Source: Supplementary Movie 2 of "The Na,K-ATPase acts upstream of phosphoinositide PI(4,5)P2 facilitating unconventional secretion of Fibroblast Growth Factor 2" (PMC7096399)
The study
FGF2 has no signal peptide and leaves cells by crossing the plasma membrane directly. The authors ask what part the α1 subunit of the Na,K-ATPase plays in this, using binding assays, simulations, live imaging and secretion assays with FGF2 variants.

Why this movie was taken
It compares FGF2-GFP variants at the inner side of the plasma membrane in living CHO-K1 cell lines. TIRF microscopy detects GFP fluorescence only close to the plasma membrane; the spots are analysed as GFP particles. Five panels, left to right as labelled: FGF2-GFP (wild type), K54E, K60E, K54/60E (lysine 54, lysine 60 or both replaced by glutamate, all GFP fusions), and GFP alone. Greyscale, background fluorescence subtracted. The drawn lines appear to mark cell outlines, though the paper does not say so. 100 frames, about 100 ms apart; the printed clock runs from 0 to about 9960 ms (small print). Scale bars 6 µm.

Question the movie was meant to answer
How do the number and behaviour of GFP particles near the plasma membrane compare between wild-type FGF2-GFP, the substituted forms and GFP alone?

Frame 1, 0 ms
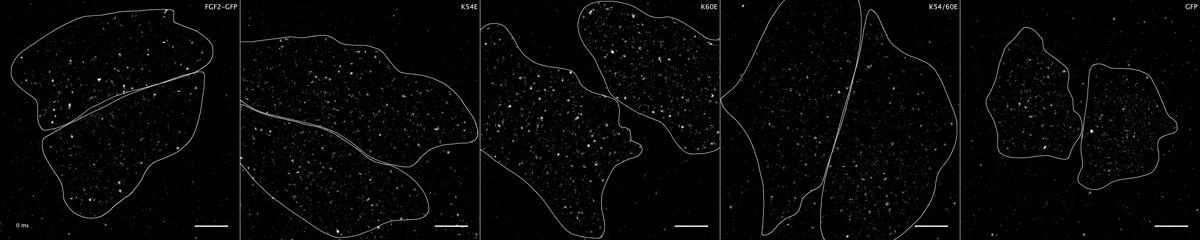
FGF2 is made in the cytosol without a signal peptide, so it bypasses the ER and Golgi and leaves through the plasma membrane itself. In other work, it docks at the inner leaflet, binds PI(4,5)P2, oligomerises into a membrane-spanning intermediate, and is pulled out by heparan sulfate chains on the cell surface. The α1 subunit of the Na,K-ATPase is thought to act upstream, as a first landing site that concentrates FGF2 beneath the membrane. Replacing lysine 54 or 60 with glutamate reverses a positive charge, which could weaken that contact; GFP alone shows what cytosolic protein does without FGF2's binding sites.

At time zero, all five cell lines already have GFP particles near the membrane, so the movie samples ongoing exchange rather than a triggered response. Wild-type and K60E cells carry scattered bright particles among many faint ones, and the close-up shows this range in K60E. Brighter spots probably hold more GFP molecules, though a single frame cannot separate oligomers from chance overlap. The double mutant shows mostly faint particles, consistent with weaker recruitment, but GFP alone also gives many spots, so presence is not proof of binding. Expression level and cell area matter too; persistence over coming frames should be more telling.

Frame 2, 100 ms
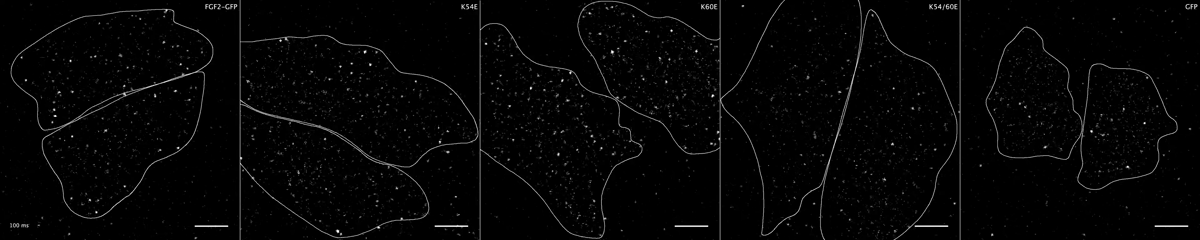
Within a tenth of a second, K60E FGF2-GFP already shows two kinds of behaviour at the membrane. Several bright particles in the close-up stay in the same place, including one at the cell margin and a neighbouring pair, so these molecules are probably held by a membrane partner. Others leave or lose signal: one of the brightest is gone and another is much dimmer, while some of the retained ones brighten. Much of the faint population is rearranged, as expected if weakly held or freely diffusing protein passes through the thin TIRF layer, though noise could add to this.

Total signal falls by about a quarter in all five panels, and equally outside the cells, so part of the loss is shared and not unbinding. Movement deeper into the cytosol, bleaching or GFP blinking could explain other losses, and none of them shows secretion. Retention in K60E suggests that lysine 60 is not essential for every stable contact; lysine 54 or PI(4,5)P2 could still hold this variant. Two frames cannot rank the five proteins, and the double mutant still looks mostly faint.

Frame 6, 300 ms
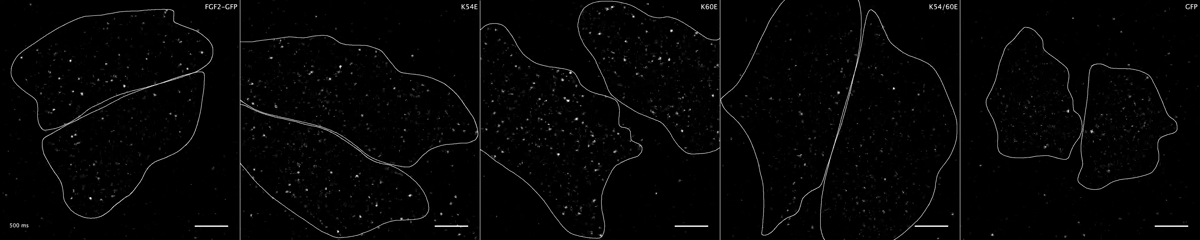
By the printed clock, 500 ms, K60E FGF2-GFP is exchanging at the membrane on several timescales. One molecule or small cluster near the cell margin keeps its place throughout, and the neighbouring pair is also at the same positions at the end, though one member drops out briefly. Another bright particle lasts about 300 ms and is then lost, while a new one appears at about 200 ms and stays, so binding and loss run side by side. A further particle fades and reappears at the same spot, which suggests GFP blinking or rebinding at one site. Apparent lifetimes therefore understate true residence.

Wild-type FGF2-GFP loses most of a bright group near one cell edge. GFP alone is mostly faint and changeable, yet one bright spot persists in place, so persistence by itself does not prove FGF2-specific binding. The double mutant still looks mostly faint, with some brighter particles. All ten cells, and the areas between them, have dimmed together since 200 ms; separately imaged cells cannot share a biological cause, so this fall says little about any protein.

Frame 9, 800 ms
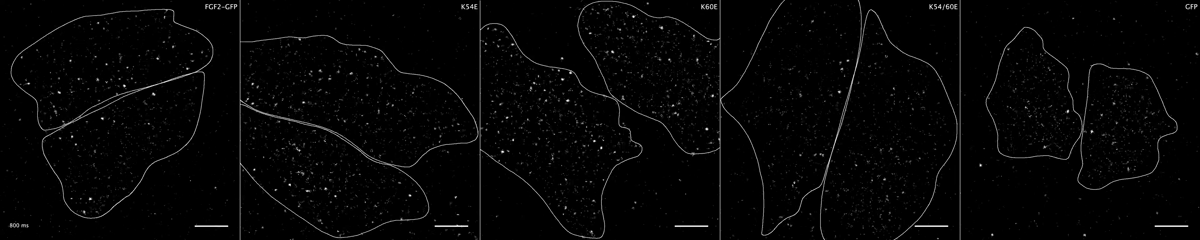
K60E FGF2-GFP keeps exchanging at the membrane while a minority stays bound. In the close-up cell, the particle at the margin has held its position in every frame since the start, now 800 ms. A bright particle arrives at 600 ms and stays to 800 ms, another appears and brightens, and a third, near the cell edge, is lost within 100 ms. Some spots vanish for one frame and return in place, again suggesting blinking or rebinding.

Wild-type FGF2-GFP also has lasting contacts, including one near the tip of the lower cell. The double mutant shows a bright particle for only a single frame, perhaps a brief encounter, but one case cannot establish weaker binding.

GFP alone remains mostly faint. One fixed bright spot lies outside the outlined cells, probably material stuck to the glass, so immobility alone cannot prove membrane binding. Faint signal rebounds in every line at once, so the earlier dimming was mostly not bleaching.

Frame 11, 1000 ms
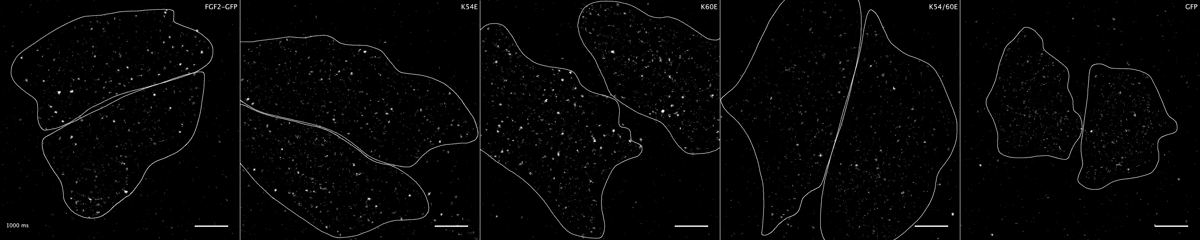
K60E FGF2-GFP stays in dynamic exchange at the membrane, with repeated occupancy of some sites. In the close-up, one particle at the cell margin holds its place from 800 to 1000 ms, dimming at the end, and another deeper in the cell also remains. Three bright ones fade sharply or vanish at 900 ms, then return at the same positions. GFP blinking or renewed binding at a lasting site fits that; random diffusion would rarely place so many replacements so precisely. Several arrivals at 900 ms, including some at a small cell protrusion, are still there 100 ms later, while two other bright particles are lost.

Wild-type FGF2-GFP retains a contact near the lower edge of the upper cell. In the double mutant, the bright particles beside the cell–cell border at 800 ms are no longer prominent. GFP alone keeps one fixed spot inside a cell, among mostly faint signal, so brief persistence still cannot establish specific binding or secretion.

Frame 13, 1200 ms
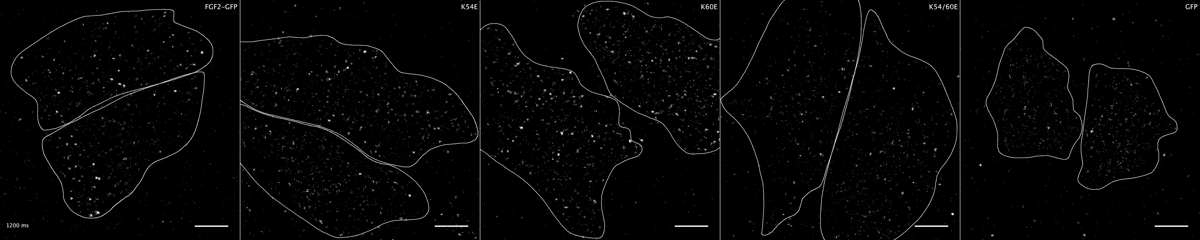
FGF2-GFP continues its steady turnover at the membrane, and over these 200 ms a few lasting contacts appear in every cell line. In K60E, the pair at the small protrusion, which arrived at 900 ms, is still there at 1200 ms, so that contact has now lasted at least 300 ms. Of two bright particles that look equally well held, one in the neighbouring cell is lost within 100 ms and another near the protrusion within 200 ms. Such abrupt losses fit unbinding of a whole cluster, but blinking or bleaching could do the same.

Wild-type FGF2-GFP keeps a particle near the far edge of the upper cell. At the lower cell's tip, fewer bright particles show at 1100 ms and the number recovers by 1200 ms, around two contacts present since the start. K54E also retains one near its upper margin. The double mutant holds one in place through all three frames, so the substitutions do not abolish every long contact; a partner other than the substituted lysines might explain it. GFP alone keeps its fixed spot too, so frequency of retention, not its mere occurrence, must separate the proteins.

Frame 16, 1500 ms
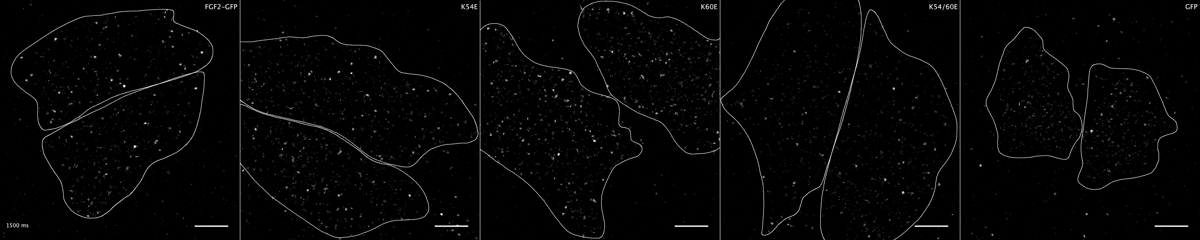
Individual FGF2-GFP contacts are ending in this interval while others hold, so the membrane population continues to turn over molecule by molecule. In K60E, the pair at the small protrusion is largely gone within 100 ms, after at least 300 ms of binding. Near-simultaneous loss might mean a shared local change, such as membrane moving away from the glass, as well as two unbindings. Two particles in the neighbouring cell keep their places from 1200 to 1500 ms, brighten at 1400 ms, then dim. Molecules could be joining and leaving a held cluster, but GFP flicker or a small shift in depth would look similar. Another bright particle there lasts only one frame.

Wild-type FGF2-GFP thins at the lower cell's tip, where two long-held contacts dim and one recovers strongly at 1400 ms, but neither site is abandoned; the contact near the upper cell's far edge stays. In the double mutant, a bright pair in one cell appears at 1300 ms and largely fades by the next frame, another brief encounter. GFP alone again retains its fixed spot, so no ranking is possible yet.

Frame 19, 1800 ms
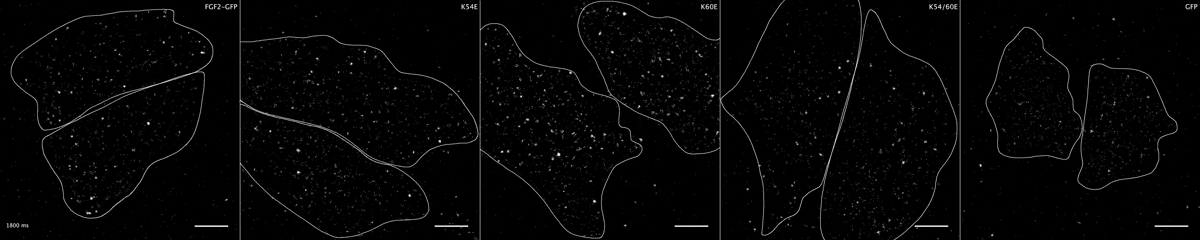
At the K60E membrane, a few FGF2-GFP contacts outlast rapid exchange all around them. Three particles, one at the cell margin, one deeper in the same cell and one in the neighbouring cell, keep their places from 1500 to 1800 ms, which fits continued capture by a membrane partner. All three sites have been occupied since the first frame, with at most brief gaps. Another bright particle largely fades by 1600 ms, while one close by emerges at 1700 ms and strengthens.

The held particle in the neighbouring cell peaks at 1600 ms, but so does a spot outside both outlines, so brightening need not mean molecules joining a cluster; GFP blinking or noise is a live alternative.

Wild-type FGF2-GFP keeps its contact at the upper cell's far edge and regains particles at the lower cell's tip. The double mutant holds one beside the cell–cell border from 1500 to 1700 ms. GFP alone keeps its fixed spot, though at 1600–1800 ms it is dimmer than at 1500 ms. A control protein can therefore stay put for 1.8 s, perhaps as an aggregate or trapped material.

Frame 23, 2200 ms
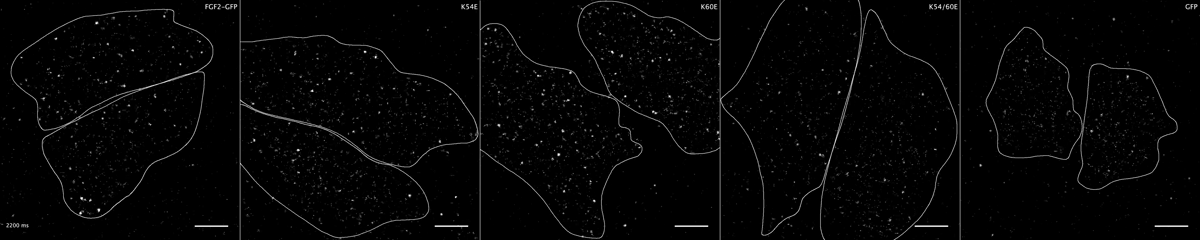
K60E FGF2-GFP now shows the two extremes of membrane contact side by side: a few sites stay occupied while most of the population turns over. The particles at the cell margin, deeper in that cell and in the neighbouring cell all keep their places to 2200 ms; each site has been occupied since the start, the first without a gap and the second dark only at 800 ms. One at the small protrusion disappears after 1800 ms and returns to the same spot at 2100 ms, and another in the neighbouring cell skips only 2100 ms; blinking or rebinding at a lasting site fits both. Two other bright arrivals at 2000 ms largely fade by the next frame.

Wild-type FGF2-GFP looks sparser at the lower cell's tip at 2000 ms, and more particles are bright there at 2200 ms. One contact is bright in all these frames and another only dims, so members flicker or exchange around lasting sites and the group does not leave together. K54E holds one contact near its upper margin throughout, so lysine 54 is not needed for every long contact. GFP alone stays mostly faint apart from its fixed spot.

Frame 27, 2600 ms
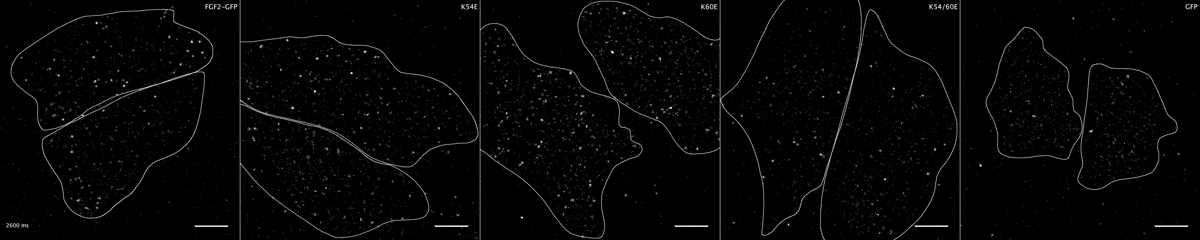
At the K60E membrane, FGF2-GFP contacts of similar brightness are now ending in different ways. The particle at the cell margin and the one in the neighbouring cell stay to 2600 ms, so those two contacts have lasted about 2.6 s, or are refilled too fast to see. A bright one deeper in the cell, present almost since the start, holds to 2400 ms, then is gone by the next frame and does not return, as a single unbinding or bleaching step would look. Another, on the opposite side of the cell, keeps its place but dims over several frames, probably a cluster losing molecules or its GFPs bleaching one by one.

Wild-type FGF2-GFP keeps four to six bright particles at the lower cell's tip, where one long-held contact dims by 2600 ms while another stays; a few more particles appear at the upper cell's far edge. K54E keeps occupying its upper margin, with interruptions. GFP alone brightens at a few sites around 2400–2500 ms, most soon fading, so brief bright contacts need no FGF2.

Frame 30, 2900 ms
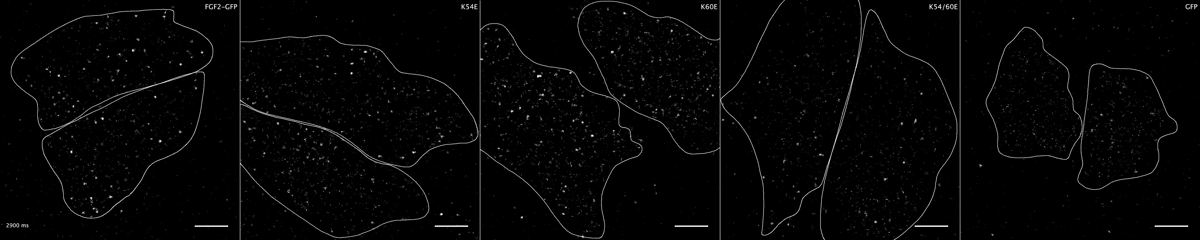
K54E FGF2-GFP shows that losing lysine 54's charge still allows both lasting and brief membrane contacts. One particle below the cell's upper margin keeps its place from 2600 to 2900 ms, dimming at 2700 ms and then recovering, while another at that margin vanishes only at 2700 ms and returns to its site; blinking or rebinding fits both better than chance arrivals. Near the cell–cell border, one particle appears at 2700 ms and stays to 2900 ms as it fades, beside another that is held throughout and ends brighter. Elsewhere, a bright contact is lost by 2800 ms, and others last a single frame. Lysine 60 may still support docking on α1, and PI(4,5)P2 could contribute, but this movie does not identify the partner.

Wild-type FGF2-GFP has few bright particles at the lower cell's tip at 2700 ms and many by 2900 ms, and keeps one contact at the upper cell's far edge. The double mutant's bright particle low in one cell is another brief event, seen only at 2700 ms. GFP alone remains mostly faint.

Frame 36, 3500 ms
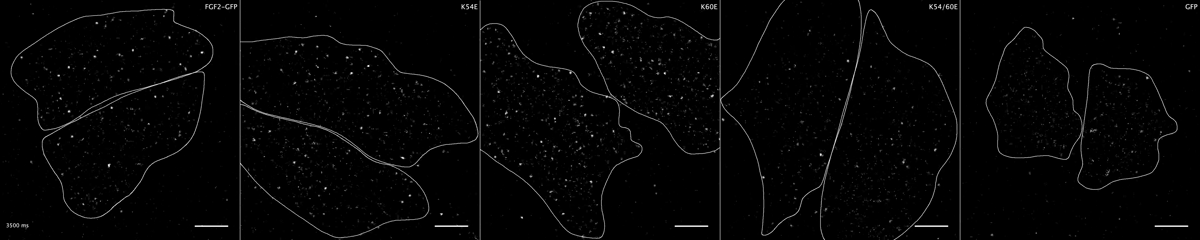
FGF2-GFP carrying K60E still keeps a few molecules or clusters tightly held while the population around them exchanges. In the close-up, the particles at the cell margin, deeper in that cell and in the neighbouring cell stay in place in every frame from 2900 to 3500 ms. The margin site has now been occupied for 3.5 s without a gap. Such immobility fits capture by a slow membrane partner, but material trapped against the glass would also stay fixed. Near the base of the protrusion, a particle arrives at 3000 ms, stays to 3400 ms and largely fades by 3500 ms: an intermediate contact ended by unbinding, bleaching or a dark state. Another repeatedly dims and recovers at one site, again favouring blinking or rebinding.

Wild-type FGF2-GFP thins out at the lower cell's tip, from nine bright particles to three; one contact that had been there since the start is lost at 3100 ms while another holds. The double mutant retains a particle near one cell's outer margin and shows another beside the cell–cell border, so long contacts remain possible without either lysine. GFP alone stays mostly faint.

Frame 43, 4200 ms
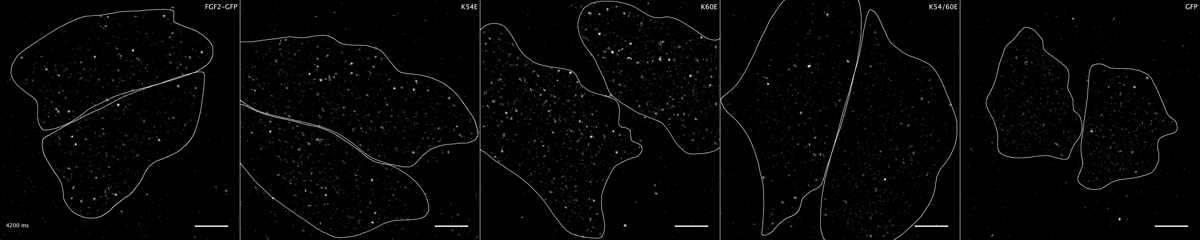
K60E FGF2-GFP keeps the same few sites occupied while the molecules around them exchange. The particle at the cell margin and the one in the neighbouring cell hold their places from 3500 to 4200 ms, the latter dimming only at 3900 ms, so neither contact depends on lysine 60, provided both are membrane-bound rather than stuck to the glass. A second bright particle is beside the latter by 4000 ms and dims by 4200 ms. The deeper particle weakens and is hard to find by the end. Near the base of the protrusion, the site that emptied at 3500 ms is occupied again from 3800 ms, with gaps, and steadily at 4100–4200 ms, so blinking or rebinding is likelier than final loss.

A site just outside the protrusion's outline, used on and off since the start, is faint at 3500 ms, bright at 3600 ms and brightest at 4000 ms, then fades. It could be protein stuck to the glass or membrane beyond the drawn edge; nothing shows that it was secreted.

The double mutant gains several brighter particles by 4000–4200 ms, while GFP alone stays mostly faint, so brief samples still fluctuate too much to rank the variants.

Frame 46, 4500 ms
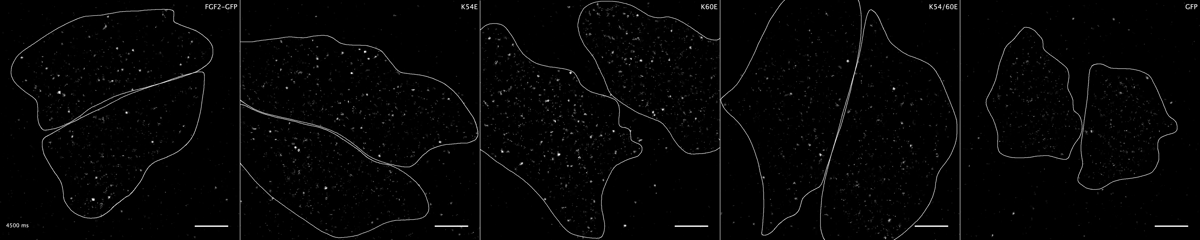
K60E FGF2-GFP still combines firm retention with rapid exchange. The particles at the cell margin and near the base of the protrusion keep their places throughout, while one farther into the cell peaks at 4300 ms, then dims. Another site brightens at 4300 ms, goes dark at 4400 ms and is faintly occupied again by 4500 ms, so blinking or rebinding is again likely. The deep site that emptied at 2500 ms is suddenly bright again at 4500 ms, showing that a long-silent position can be refilled or its GFP reawakened. In the neighbouring cell, several bright particles fade within 100 ms, but about seven in ten sites stay occupied, its usual rate, so no shared cause is needed.

Wild-type FGF2-GFP gains two contacts at 4300 ms, one in the middle of the lower cell and one at its tip, and both last to 4500 ms. The double mutant loses a bright particle by 4300 ms but keeps one at the outer margin, so the substitutions have not removed every stable contact.

GFP alone stays mostly faint. Outside the cells, one spot beside K60E persists while another near GFP alone disappears by 4400 ms, so neither persistence nor sudden loss requires a membrane partner.

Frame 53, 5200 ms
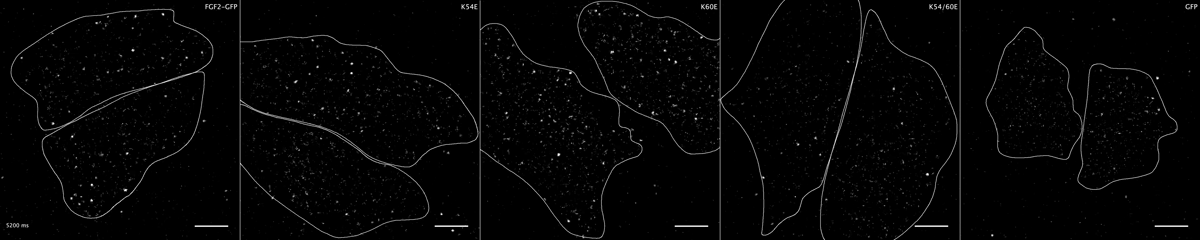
K60E FGF2-GFP keeps hold of a few membrane sites while brighter contacts around them come and go. The deep site that returned at 4500 ms flickers off at 4600 ms and is bright in every frame from 4700 ms. In the neighbouring cell, one particle at the edge facing the protrusion stays in place from 4500 to 5200 ms. Another, farther inside, also keeps its place but brightens at 4600–4700 ms, dims at 4800 ms, recovers by 5000–5100 ms and dims again. A held cluster with blinking GFP, or one exchanging members, would fit that. Other bright particles there last a single frame.

The spot outside the protrusion nearly vanishes only at 4600 ms and is back from 4700 ms. If it lies on the glass, blinking alone can mimic rebinding, so repeated returns inside cells are weak evidence for a docking site.

Wild-type FGF2-GFP gains a bright contact at the lower cell's tip at 4800 ms that is still held at 5200 ms, when the tip also has more bright particles. The double mutant also has a few bright contacts, while GFP alone stays mostly faint inside its cells.

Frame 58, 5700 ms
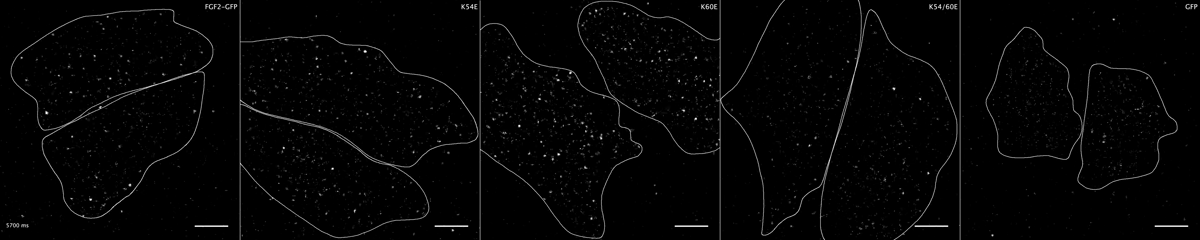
K60E FGF2-GFP goes on turning over in the neighbouring cell without any collective loss. Bright particles there are fewer at 5400 ms than at 5300 ms, about 20 instead of 31, and recover by 5600 ms, yet total signal barely falls and most occupied sites stay occupied. That is the cell's usual spread between frames, as expected when many molecules bind, leave and blink independently.

The contact at the edge facing the protrusion brightens at 5300 ms, fluctuates and is almost gone by 5700 ms, so even long-held molecules eventually leave, bleach or go dark. Farther inside, a new particle arrives at 5500 ms and stays to 5700 ms, dimming.

Wild-type FGF2-GFP thins at the lower cell's tip to 5500 ms and recovers by 5600 ms; the contact that arrived at 4800 ms is lost at 5400 ms, after about 600 ms. The double mutant loses a particle near its cell–cell border at 5600 ms, in one frame, after occupying that site since about 800 ms with short gaps. Nearly five seconds at one place shows that its contacts can be as durable as those of FGF2 with both lysines. GFP alone stays mostly faint.

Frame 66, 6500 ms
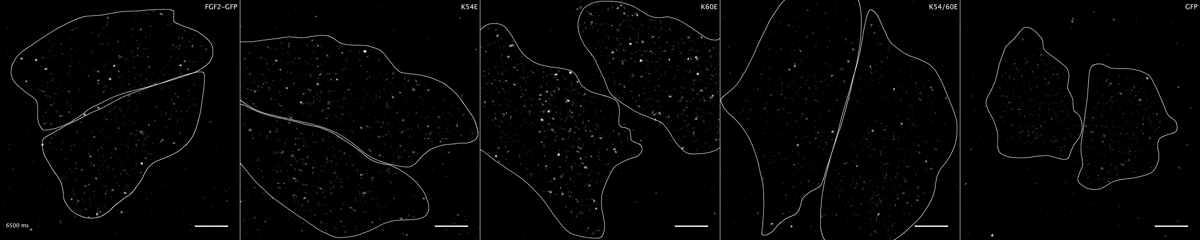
K60E FGF2-GFP remains held at a small set of membrane sites while most of its population turns over. The particle at the cell margin and another deeper in the same cell are visible in every frame from 5700 to 6500 ms. The margin site has been occupied for 6.5 s without a dark frame, and the deeper one for 1.8 s since it was refilled. A similarly bright particle nearby is gone by 6000 ms, so brightness does not predict how long a particle stays.

Several other sites are used intermittently. One near the middle of the cell is bright at 6000 ms, faint at 6100 ms and bright again at 6400–6500 ms, while another is prominent at 5700 and 6100 ms but faint between. GFP blinking or rebinding could explain both, though chance matches are possible among so many faint particles.

K54E also retains its upper-margin contact throughout. The double mutant has a bright particle at the same place at 5700 and 6000 ms that flickers off at 6100 and 6400 ms and is there, dimmer, at 6500 ms. At the wild-type lower cell's tip, one long-used site empties by 6300 ms and another contact settles nearby from 6100 ms. GFP alone stays mostly faint.

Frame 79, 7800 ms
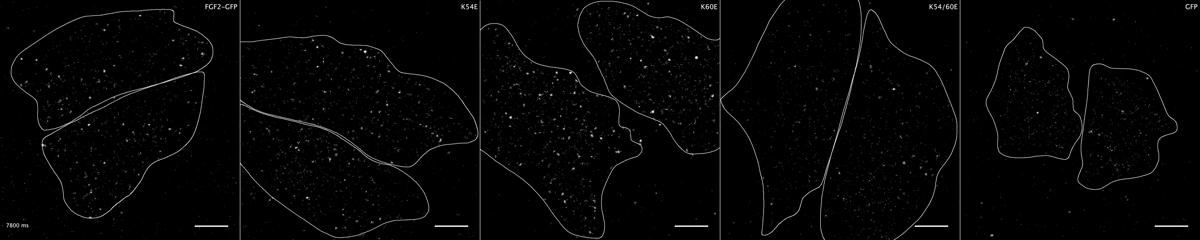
K60E FGF2-GFP keeps its longest contacts fixed in place as well as long-lived, which limits what could be holding them. The particle at the cell margin stays put to 7800 ms, in every frame since the start, wandering only about 30 nm. The deeper one holds from 4700 ms, flickering from 7600 ms as a cluster losing molecules or bleaching GFP might. Membrane PI(4,5)P2 drifts at about 0.1–0.3 µm²/s (PMC9698391), micrometres in that time, so a single freely moving lipid cannot be the anchor: a large oligomer, a slow protein partner or a pinned membrane patch is likelier, if these are not glass-stuck particles.

Of two bright particles in mid-cell, one is lost by 6700 ms and the other by 6900 ms. A site beside the margin particle is empty at 6700 and 7600 ms but occupied again by 7800 ms. The neighbouring cell's contact, in place with short gaps since the start, fades at 7700 ms.

A wild-type contact at the lower cell's tip disappears at 7000 ms after almost seven seconds. K54E keeps its upper-margin contact, dark only at 7300 ms. The double mutant has few bright particles; GFP alone stays faint.

